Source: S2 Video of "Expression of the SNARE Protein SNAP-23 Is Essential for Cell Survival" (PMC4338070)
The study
The authors made mice in which SNAP-23, a SNARE protein involved in membrane fusion and exocytosis, can be deleted by Cre recombinase, and examine the effect of deletion in lymphocytes and in cultured mouse embryonic fibroblasts (MEFs).

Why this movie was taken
It follows the morphology and behaviour of MEFs given Cre. The cells are SNAP-23 fl/- MEFs (the only SNAP-23 source is a floxed transgene), infected with a retrovirus expressing GFP and Cre. Green (GFP) marks infected, Cre-expressing cells; grey is differential interference contrast, which also shows cells without GFP. Single panel, confocal, 20x objective, 1.0 µm optical slice, 0.44 µm per pixel at acquisition. Filming began 4 days after infection, at 37°C. The caption gives one image every 20 min for 30 h, but the file has 76 frames, so the exact timing is uncertain; no clock or scale bar is visible. The caption calls the line 75.1, whereas a figure legend lists 75.1 as fl/+; the genotype here follows the caption.

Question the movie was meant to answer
How do the shape, position and condition of GFP-positive and GFP-negative cells compare over time?

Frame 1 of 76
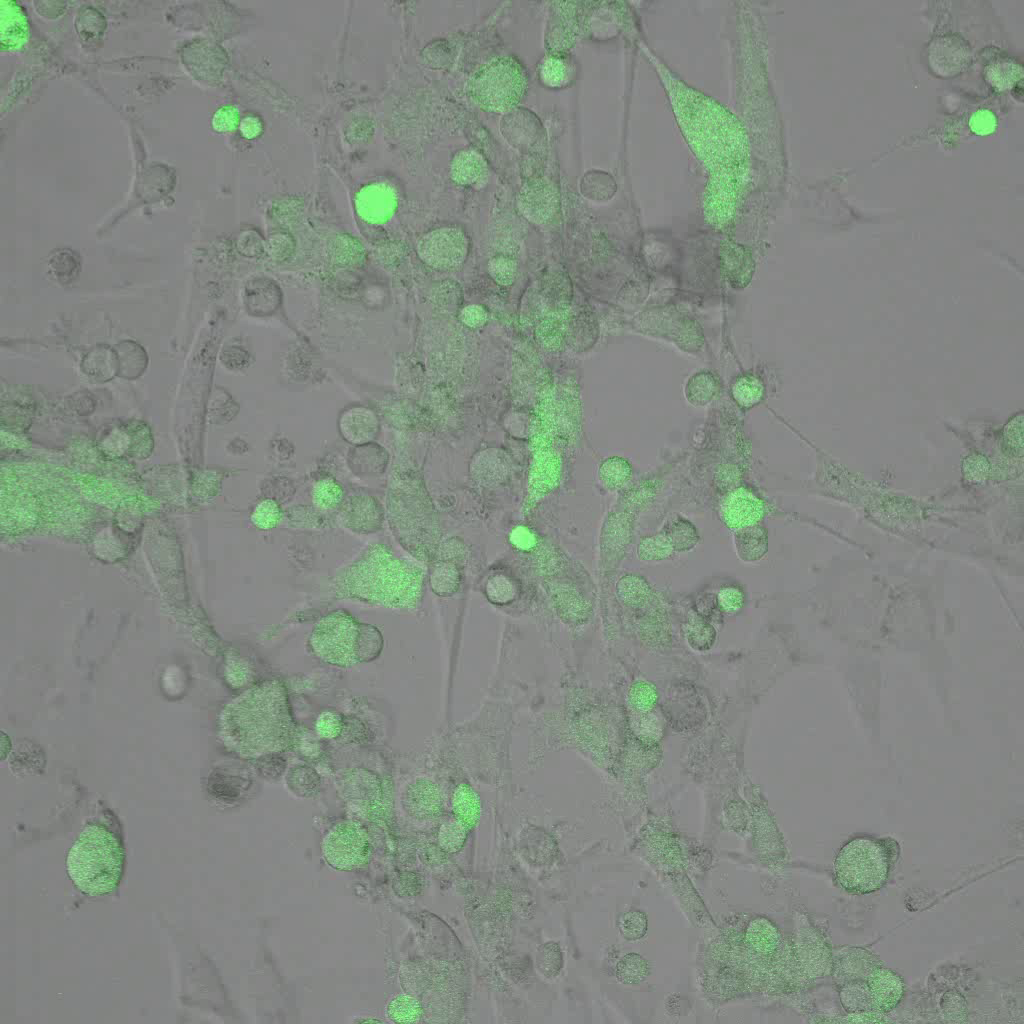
Fibroblasts normally stay flat by gripping the matrix through integrins and pulling on it with actin, while vesicle traffic keeps renewing their surface. SNAP-23 sits mainly at the plasma membrane, where it pairs with syntaxins and vesicle VAMPs to drive fusion, delivering cargo and new membrane. In these fl/- MEFs, Cre removes the only SNAP-23 source, and existing protein must then decay or dilute away. GFP therefore reports infection and Cre expression, not SNAP-23 loss itself. The movie asks whether cells that lose this fusion machinery can keep their shape, attachment and viability.

Four days after infection, the culture is already in poor condition. Many GFP-positive cells have rounded into smooth spheres, often clustered on other cells, and some are small, compact and intensely fluorescent, probably shrinking and dying. Others remain spread, including a long spindle-shaped cell and a polygonal one, so the population is out of step, perhaps because residual SNAP-23 differs. GFP-negative cells include thin, flat fibroblasts, but also round cells and granular bodies, some possibly dead cells that leaked their GFP. One frame cannot separate SNAP-23 loss from Cre or viral toxicity, or mitotic rounding from detachment. The thin optical slice also favours tall, round cells, so brightness is not a straightforward measure of expression.

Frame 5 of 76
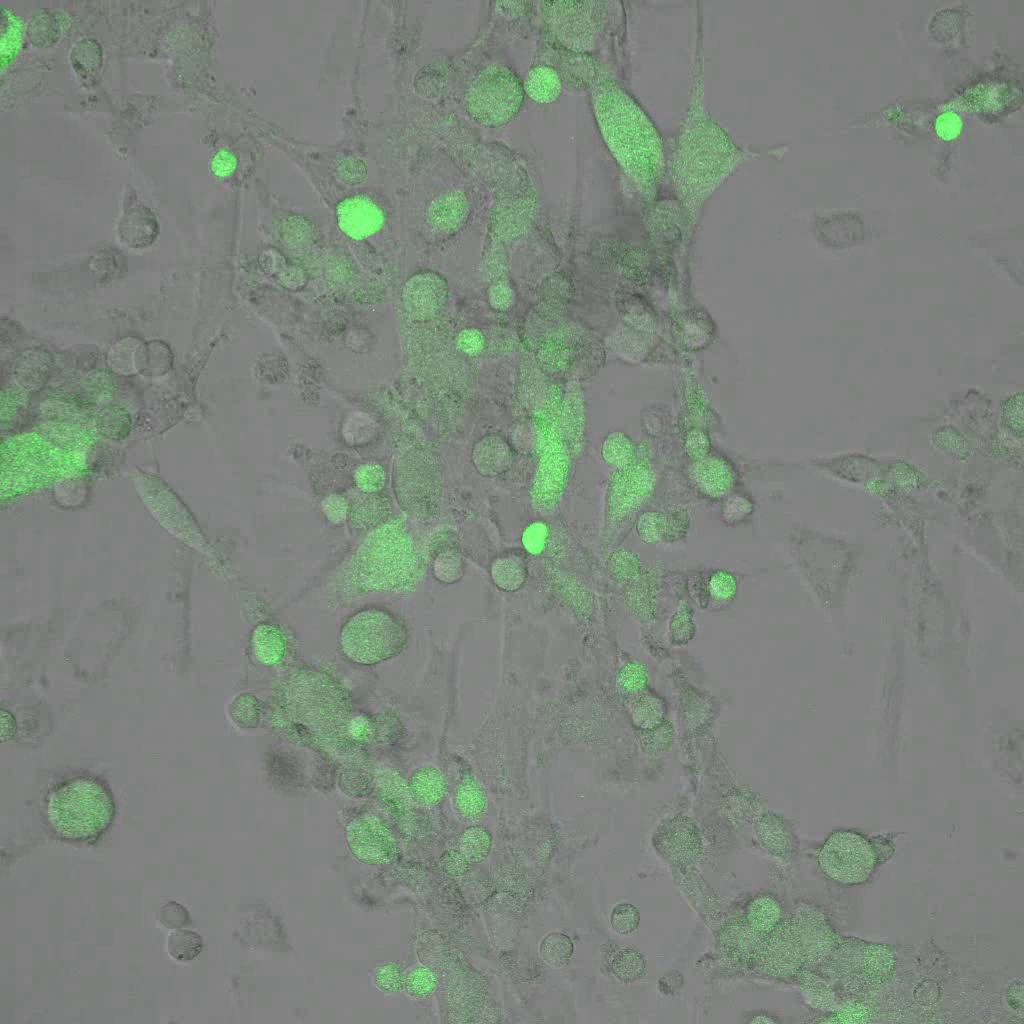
The GFP-positive cells are pulling in their edges, but some can still protrude, so attachment and actin-driven movement are weakened rather than abolished. The large cell at the culture's left margin withdraws its broad edge, and the long spindle cell shortens into a compact spindle. Beside it, a dimmer GFP-positive cell broadens to a polygonal shape and sends out a fine process, which fits residual SNAP-23 or membrane delivery that does not depend on it.

A thin central cell contracts into a thick wedge and looks brighter, probably because more cytoplasm now fills the optical slice rather than because it makes more GFP.

One of a pair of small, intensely fluorescent spheres loses its signal abruptly, with a faint grey body briefly left in its place. Membrane rupture with GFP leakage would explain this, strengthening the earlier suspicion that some GFP-negative debris came from infected cells, though movement out of focus remains possible.

A GFP-negative spindle at lower left rounds into a sphere by frame 4 and is two touching, unequal bodies in frame 5. This could be a division, so rounding in GFP-negative cells need not mean failing attachment.

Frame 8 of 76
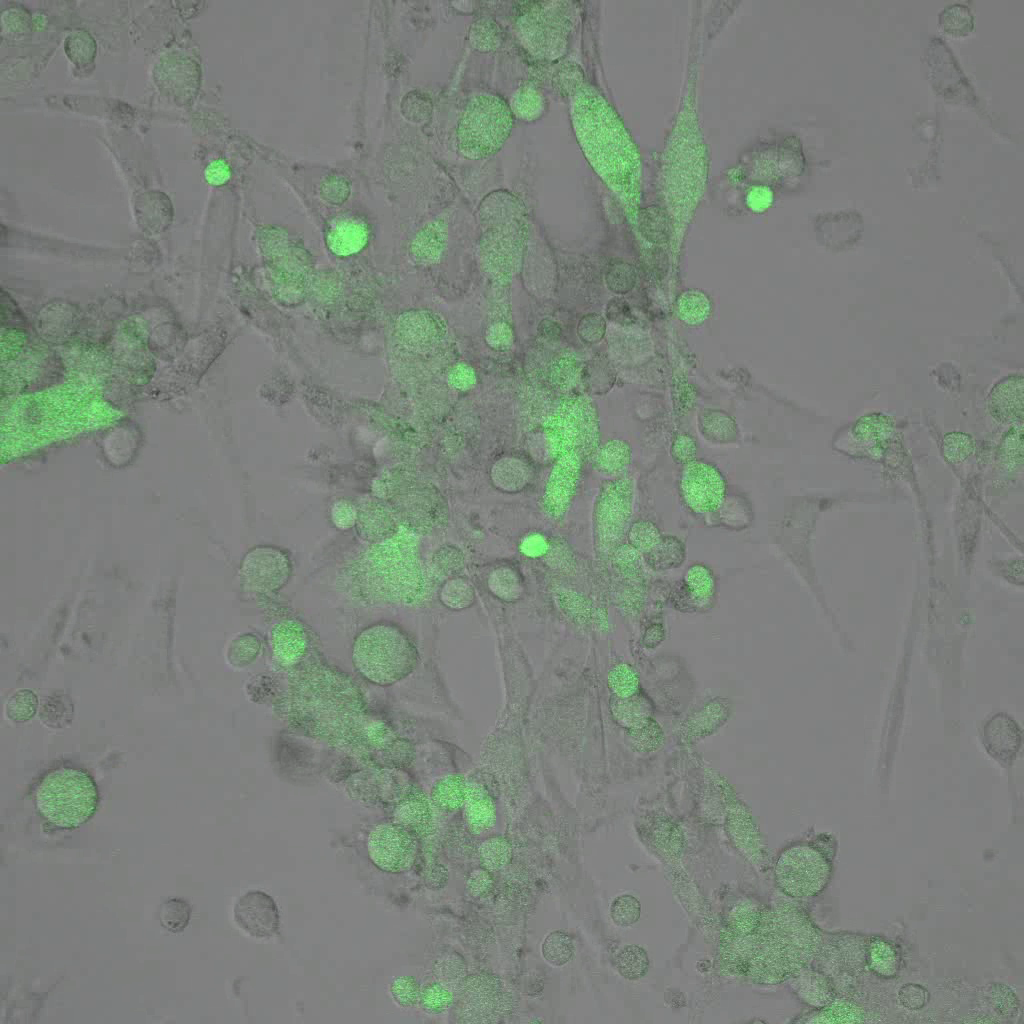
Several GFP-positive fibroblasts are losing anchorage, and the collapse can be quick. A slender spindle cell on the culture's left side gives up its far end within one frame, pulls its body into a rough ball beside the neighbouring cluster, then becomes a smooth sphere two frames later. Letting go first and smoothing afterwards suggests that adhesions failed while the actomyosin cortex could still contract. Mitotic rounding remains possible, but this cell does not divide here.

The polygonal cell withdraws the fine process I noted earlier and narrows to a bipolar spindle, so that outgrowth was not stabilised. Missing membrane or integrin delivery could explain this, though fibroblasts routinely retract protrusions.

Near the right margin, another GFP-positive cell is carried about 90 µm toward the process it had extended, slowing as it compacts, with an intensely fluorescent sphere still attached. Nearby debris stays put, so this is not stage drift. By frame 8 its body is granular and has lost most of its GFP while the attached sphere stays bright. That makes recoil of a failing cell more likely than healthy traction, with leakage the probable cause of the fading.

Many thin GFP-negative fibroblasts remain elongated, but some GFP-negative cells are round too.

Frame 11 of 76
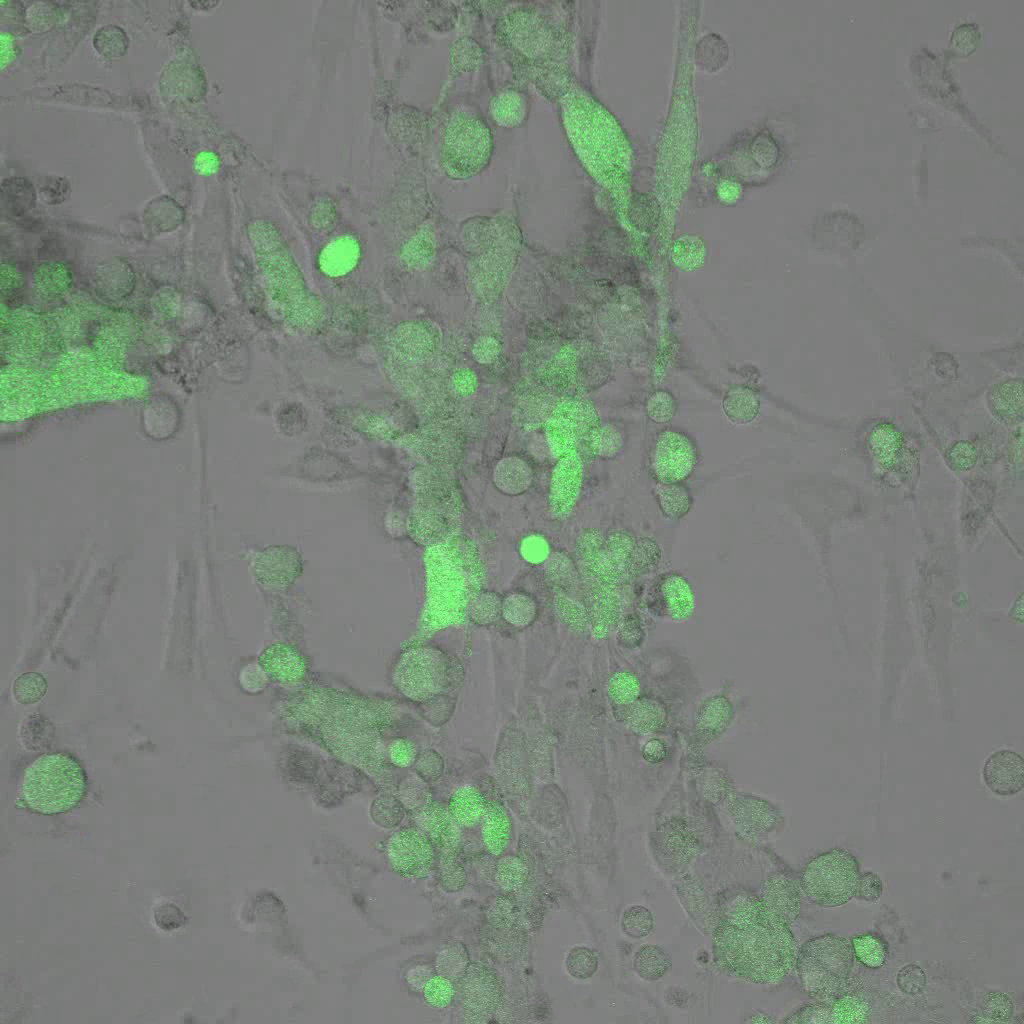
Contraction is now overcoming attachment and pulling joined cells together. A broad, diffuse GFP-positive cell left of centre collapses within one frame into a narrow, concave-sided block, and the large sphere below it shifts toward it in the same step, so the two are probably mechanically linked. Nearby, an elongated GFP-positive cell shortens into a lobed cluster. Actomyosin still generates force, which argues against simple loss of energy; weakened anchorage is more likely, though the adhesions themselves are not visible.

Some rounded cells then appear to rupture. Two small spheres, one in the lower pair and one beside the left-hand chain, lose GFP between successive frames while their grey bodies remain. That favours leakage over departure from focus and confirms that a GFP-negative sphere need not be uninfected.

GFP-negative cells round as well. At the right margin one loses its tail and becomes a sphere. At lower left a rounded one is two touching bodies in frame 9, and material beside the remaining sphere flattens by frames 10 and 11. Division with a daughter re-spreading fits that case best, so rounding here can be part of a healthy cell cycle.

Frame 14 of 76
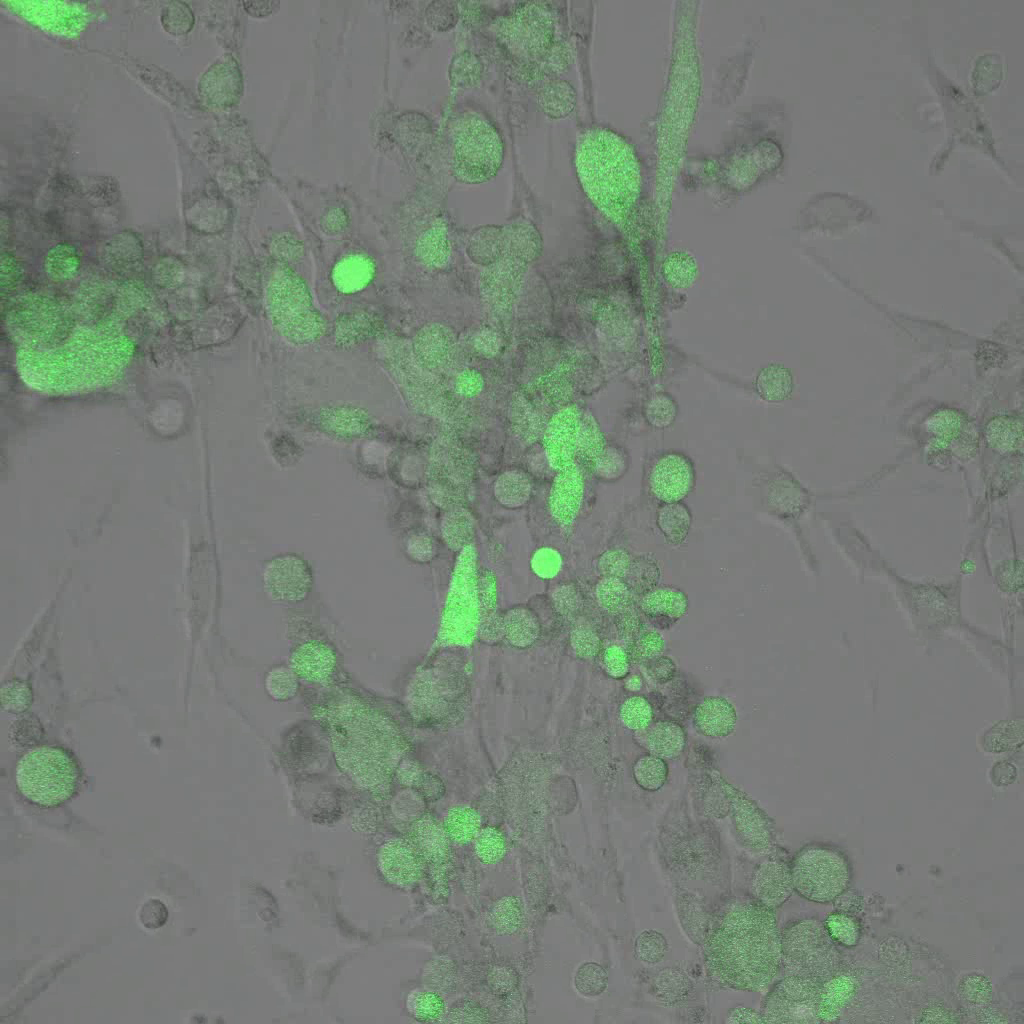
The rounding programme is now breaking up the GFP-positive groups. The lobed cluster right of centre resolves within one frame into distinct lobes, and two frames later it is a loose bunch of spheres plus at least one tiny fragment. Several rounded cells losing their hold on one another would explain this, as would apoptotic fragmentation. My earlier description of one shortening cell is therefore uncertain.

Elsewhere, failing anchorage lets cortical tension reshape cells. The large left-margin cell withdraws its pointed corner and becomes a smooth dome, the central block tapers into a wedge, and the compact spindle near the top swells into a teardrop. A thin tail below it suggests that contact persists there.

Two more small, intense spheres lose their signal, one by frame 13 and one by frame 14, consistent with further rupture.

In contrast, cells with little or no GFP in the open area on the right remain flat and carry long branching processes, so the medium can still support spreading. Slight focus changes may exaggerate how distinct they look.

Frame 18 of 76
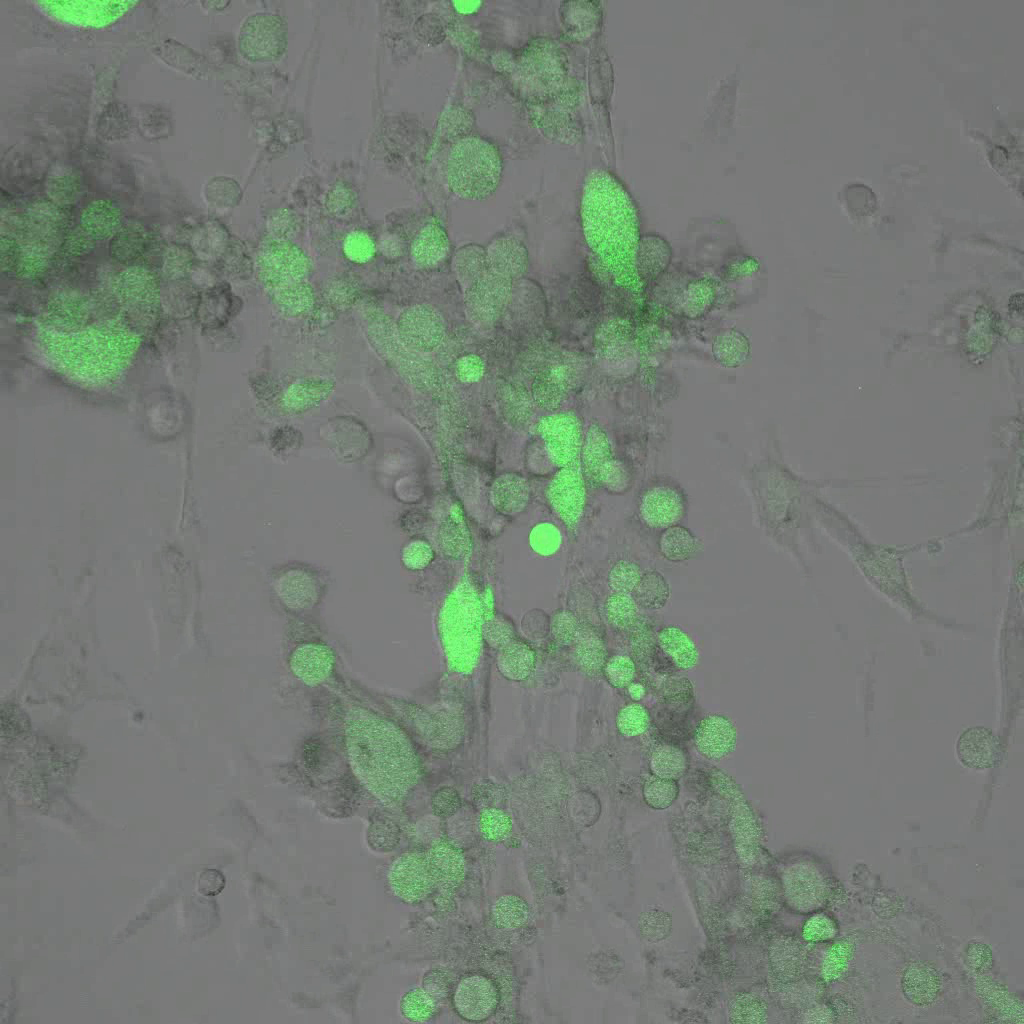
Stored tension is released as another anchor fails. The long spindle cell near the top holds its length through frame 16, then by frame 17 is gone from its place. It probably recoiled into the knot where its lower end met the teardrop cell's tail. That cell shifts toward the knot as its tail shortens, and a small neighbouring cluster also moves that way, so these cells were probably linked.

The central wedge withdraws its lower corners and thickens, leaving a thin tether to the cell above.

Two large GFP-positive bodies, a smooth sphere at the left margin and a lobed one at lower right, lose about 80% of their GFP between frames 16 and 17. Each leaves granular material where it stood, the left one still faintly fluorescent, so rupture with leakage fits far better than detachment.

A very bright sphere left of centre becomes irregular, then is narrower, with a dim body beside it. Shedding a bleb, or early fragmentation, could explain this, as could part of the cell leaving the optical slice. So many changes in one step could also reflect a disturbance or longer gap.

Two flat, GFP-negative cells at upper right also contract, one into a small sphere, weakening the contrast I drew earlier, although others nearby stay spread.

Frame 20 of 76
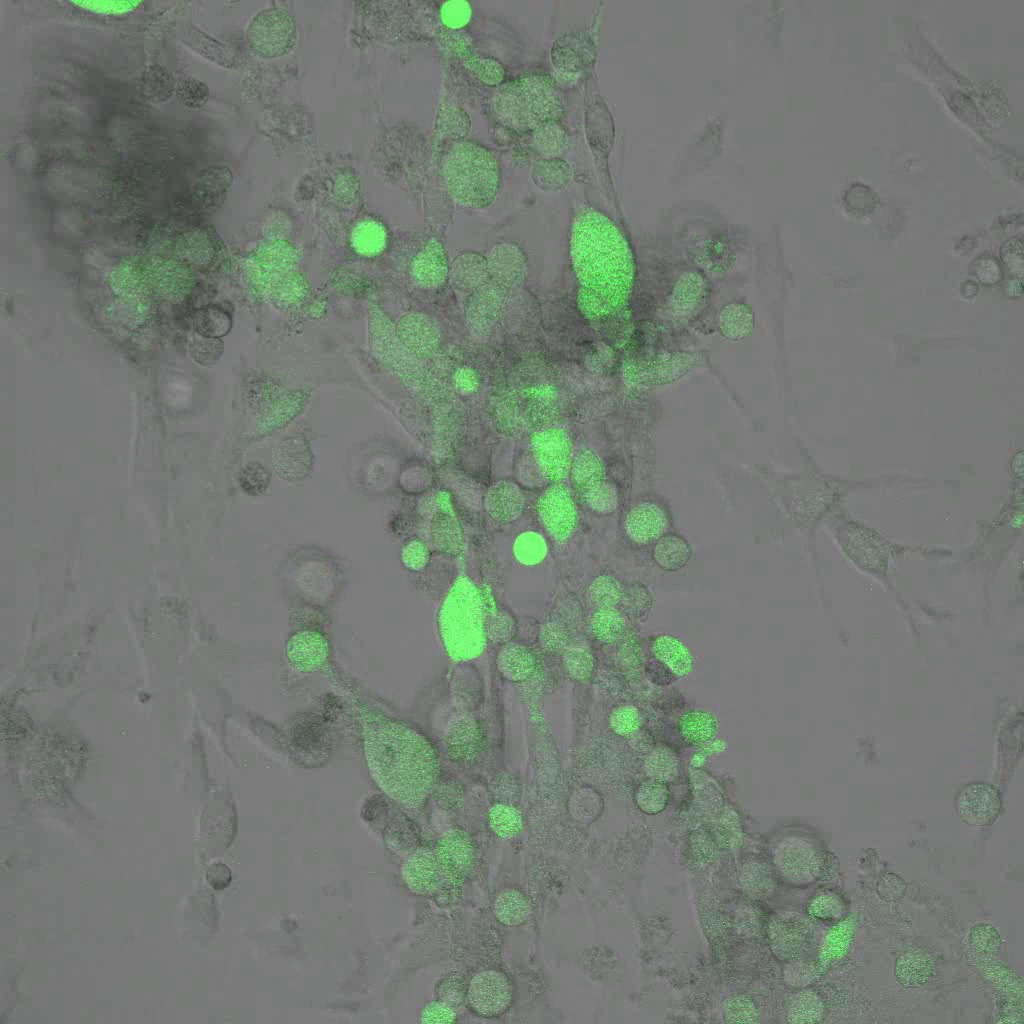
Loss of anchorage now lifts a whole group of cells. The large GFP-positive dome and the spheres piled against it at the left margin dim first, then leave the margin as the cluster becomes a dark, blurred mound with GFP only along its inner edge. Cortical contraction probably peeled this cohesive aggregate off the dish, raising much of it out of the optical slice. Blurring accompanies the dimming, so the GFP loss here is not good evidence of rupture; the blurring sphere in the chain below is a similar case.

The very bright sphere left of centre, which had narrowed to about 14 µm, is again a smooth sphere of about 16 µm in frames 19 and 20. It was therefore not breaking up; a shed bleb or a shift in the slice fits better.

The teardrop cell withdraws the tail that held it to the knot and becomes a blunt ovoid, so that contact was not durable. Beside the knot, a small bright cell breaks into specks within a granular body, consistent with apoptotic fragmentation.

Adhesion is not lost everywhere: a GFP-positive cell at the knot appears as a tapered spindle pointing outward, and GFP-negative cells on the right keep their processes, though one body looks more compact.

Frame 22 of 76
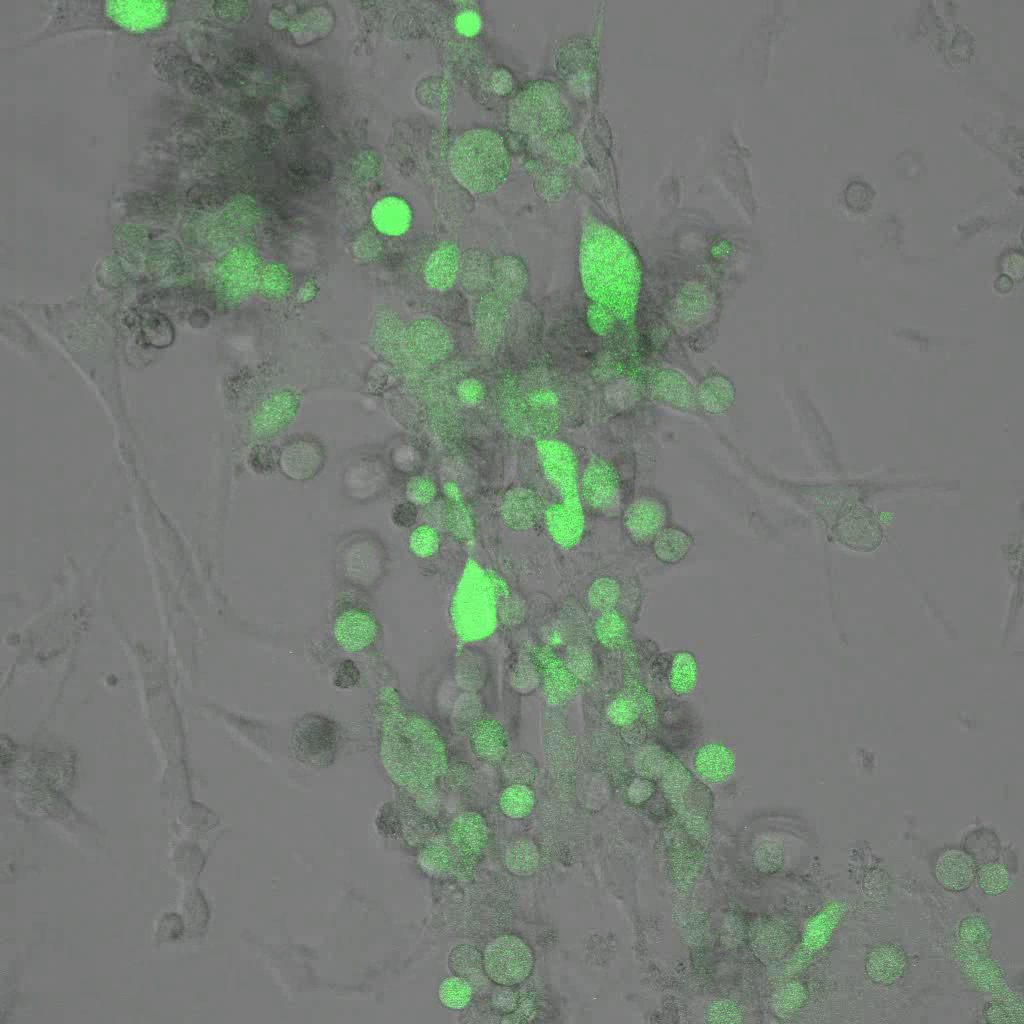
Contraction is dragging the lifted aggregate inward: the dark mound moves from the left margin toward the central mass, with its GFP-positive cells following. The aggregate probably still holds together and pulls on remaining contacts, although loosened cells could also drift. Behind it, long, flat fibroblasts with little GFP become clearer; they look uncovered or better focused rather than newly spread.

The large teardrop cell at lower left still has its tail in frame 21, then withdraws it by frame 22 as its body shortens and moves inward, consistent with release under tension. The tapered cell at the knot has lost its point, so the outward spindle I noted earlier did not last. On the right, a flat cell with little GFP also withdraws its branching processes and compacts, while its neighbour keeps a long one, so spreading fails there too, cell by cell.

A very bright central sphere disappears by frame 21 while nearby cells stay sharp; rupture or detachment would explain it.

